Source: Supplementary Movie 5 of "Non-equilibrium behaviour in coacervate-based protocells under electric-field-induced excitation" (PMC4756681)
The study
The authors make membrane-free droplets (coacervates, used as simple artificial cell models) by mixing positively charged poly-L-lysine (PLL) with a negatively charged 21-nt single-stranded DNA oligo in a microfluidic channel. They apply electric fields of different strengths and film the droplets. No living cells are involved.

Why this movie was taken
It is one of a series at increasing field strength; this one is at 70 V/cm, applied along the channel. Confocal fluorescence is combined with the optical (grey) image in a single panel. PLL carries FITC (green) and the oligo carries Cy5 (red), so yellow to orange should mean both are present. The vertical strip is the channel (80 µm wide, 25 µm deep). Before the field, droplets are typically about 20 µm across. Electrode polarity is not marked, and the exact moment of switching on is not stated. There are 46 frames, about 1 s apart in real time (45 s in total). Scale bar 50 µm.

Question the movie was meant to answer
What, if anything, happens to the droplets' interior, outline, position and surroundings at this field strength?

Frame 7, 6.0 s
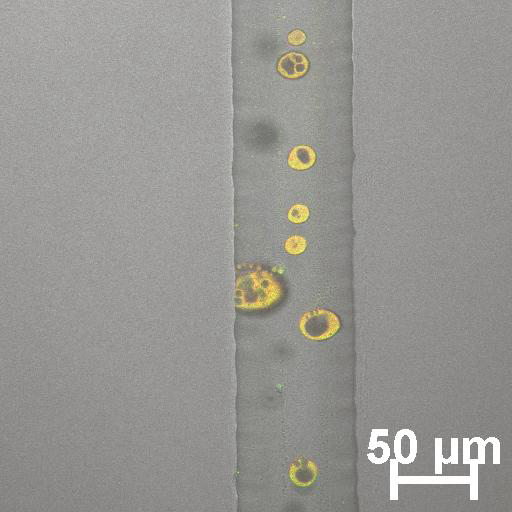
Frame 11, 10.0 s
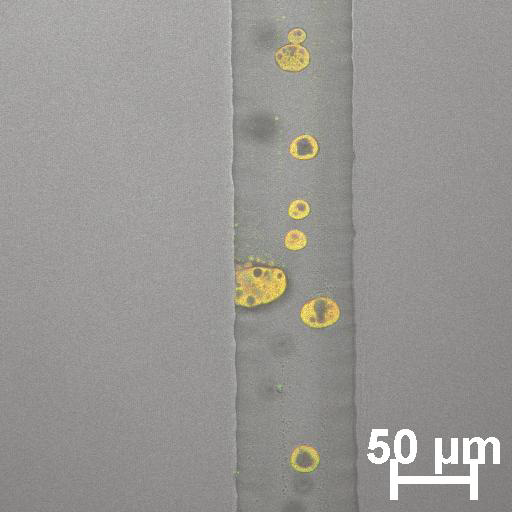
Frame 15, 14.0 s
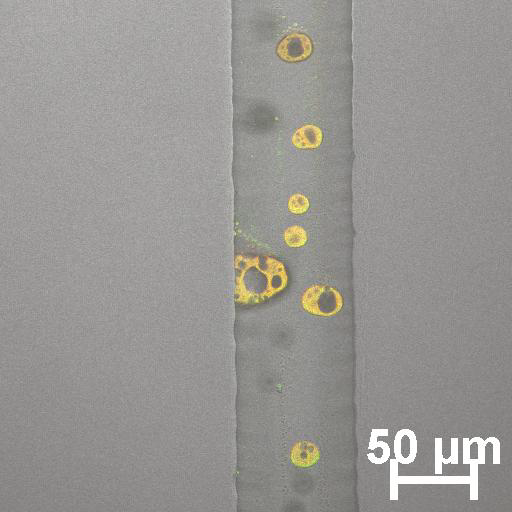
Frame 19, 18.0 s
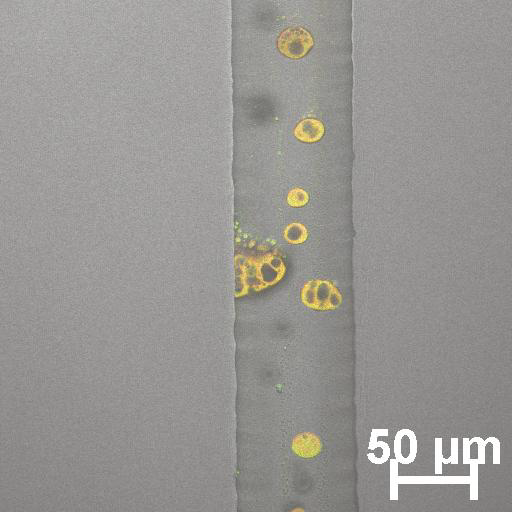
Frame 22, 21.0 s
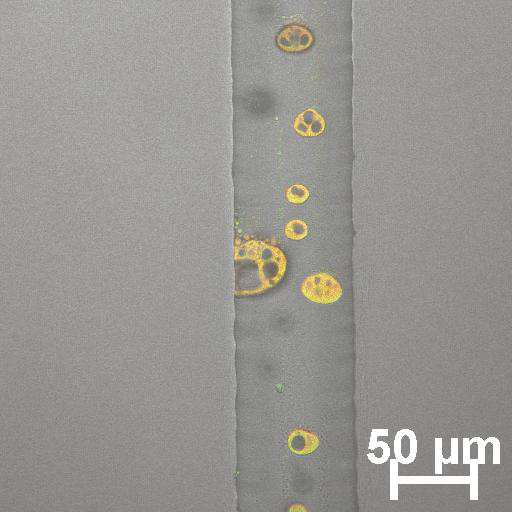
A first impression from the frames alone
Oligo and PLL shift against each other inside the dense liquid without the droplet dissolving. Seen (as measured in the notes): oligo signal lies a few tenths of a micrometre toward the leading side relative to PLL once vacuoles start, and the offset fades within about 1-3 s after migration stops. Known: opposite charges are pulled in opposite directions by a field. Inference: the coacervate behaves as a polarizable two-component liquid, and the fast fading suggests chains re-mix over the offset distance in about a second. The charge imbalance at the two faces could itself drive surface flow, rupture or polymer release.

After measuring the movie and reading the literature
Electric field gives droplets reversible two-coloured sides
While the field is on, most of these artificial-cell droplets show relatively more DNA signal on one face and more polylysine signal on the other, and this mostly evens out within seconds of the field going off; whether the polymers really move or the dyes merely respond to the field is untested.

The tests that would settle the cause, reversing polarity, swapping dyes or using a pH-insensitive dye, cannot be run on these files. What follows establishes a pattern, not a mechanism.

When the field comes on, the droplets stop being evenly coloured. The oligo (red) signal becomes relatively stronger on the upper, leading face and PLL (green) on the lower. Paired droplet by droplet, this occurs in 42 of 46 comparisons over six movies (7/7 in this one) and reverses on switch-off in 35 of 38 (5/5 here). The movies appear to reuse droplets, so the counts are not independent. In this movie the red centroid shifts about 0.35 um against green, and the whole interior carries a gradient. The reader's chosen case, vacuole-free at 70 V/cm, gives only two usable droplet-frames, split one each; the vacuole-free evidence comes from 30 V/cm, 29 of 29 droplet-frames.

Sequential scanning of drifting droplets fails: still droplets at 30 and 40 V/cm show the gradient without speed dependence, and a simulated colour shift is too weak. Some measurements are awkward. A smaller sideways change appears at 50 and 100 V/cm, recovery at 10 V/cm is only 4 of 6, and the gradient lapses mid-recording in three movies.

The proposed cause is only partly supported. Red rises toward the top (36/46) while green falls (39/46), opposite changes as displacement would give. But Figs 1 and 2 place the negative electrode at the top, so the negatively charged oligo is on the wrong side for simple attraction. At 100 V/cm red does not respond at all (2/5) and only green dims, which fits FITC reacting to local acidity or ions. Fig. 1b also shows field-free hemispherical droplets with a vertical colour difference, so tilting could fake part of the gradient. Fading takes roughly 2-5 s, faster than chain diffusion measured in another coacervate suggests, so rapid chain re-mixing is not shown.

The paper plots the average PLL/oligo ratio and reads its change as PLL loss (Fig. 3d). Here the average recovers fully at 70 V/cm, about half at 40 and 50, and little at 100 V/cm, so some loss may coexist with a reversible effect. The paper already shows a one-sided, reversible pattern for a small cation (Fig. 5g, Supp. Fig. 4). What remains new is that the polymer signals themselves do so. Yin 2018 could not be opened.

Verdict: the pattern is real and repeats; it is a new case of a known kind, with its cause open.

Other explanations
1. Local dye response (FITC dimmed by acid or ions at the cathode face): about 35% as main cause. For: green is the larger change at 70 V/cm and the only one at 100 V/cm (5/5); rapid recovery fits small ions. Against: does not explain the red rise (36/46), Cy5 being excited separately at 638 nm; a separate Cy5 response would be needed.
2. Shape or focal-plane effect: about 15%, raised after viewing Fig. 1b, where field-free droplets are hemispheres that look orange on top and greener at the base. If the field tilts or lifts a droplet, one confocal slice could show a false side-to-side gradient and a reversible change in mean ratio. For: droplets deform at 70-100 V/cm. Against: paper reports unchanged shape at 30-40 V/cm, where the gradient is present; grey/blue channel does not follow it.
3. Irreversible PLL loss from the leading face: about 5-10% for the gradient. For: green ejectiles above droplets; mean ratio only part-recovers at 40, 50 and 100 V/cm. Against: gradient reverses in 35/38.
4. Sequential scan plus motion: <3%. Still droplets, speed correlation near zero at 30 and 40 V/cm.
5. Rigid colour misregistration or drift: <5%. Simulated shifts too weak. Not wholly closed by the transverse control, which moves at 50 and 100 V/cm.
6. Overlay compression and clipping: affects amounts, not the on/off pattern; saturated pixels at most 4%.

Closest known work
Nearest opened: PMC4756681 itself (opened). Same: one-sided, reversible redistribution inside these droplets, for 2,3-DAP (Fig. 5g, Supp. Fig. 4), and a changing average PLL/oligo ratio (Fig. 3d). Left as new: the two polymer signals also differ between faces, from 10 to 100 V/cm, with the oligo signal on the nominal cathode side, and it mostly reverses in seconds. PMC9372540 (opened, passages): highly polarisable coacervate droplets, internal convection in fields of order 10 V/cm, FRAP D 0.16 um2/s; no polycation/polyanion separation in passages read. PMC11053090 (opened, passages): droplet microelectrophoresis; no internal gradient in passages read. PMC8905490 (opened, passages): ssDNA/PLL coacervate FRAP without field; numerical D not obtained. PMC12872462 (abstract opening only): condensates holding pH shifts. Yin 2018, Soft Matter (field-induced circulation and vacuolisation): known only from citations in checks, not openable, and the likeliest overlap.

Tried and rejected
Sequential scan. Rigid shift, with simulated shifts as positive control (28). My own earlier reading that red alone changes at 10 V/cm: withdrawn, green falls there in 7/8 droplets though less (-1.5 against +3.9). Transverse control: clean in the main-movie slope (28) but not at 50 and 100 V/cm (40). Decay against size: inconsistent and too noisy (32). Scaling with field: rises broadly from 10 to 70 V/cm but not monotonic, with 40 below 30 and 100 below 70 (39). Half-maximum edge shifts: too noisy (19). Frame-to-frame tracking in a check was too strict (no 50 V/cm tracks) and was replaced by a check.

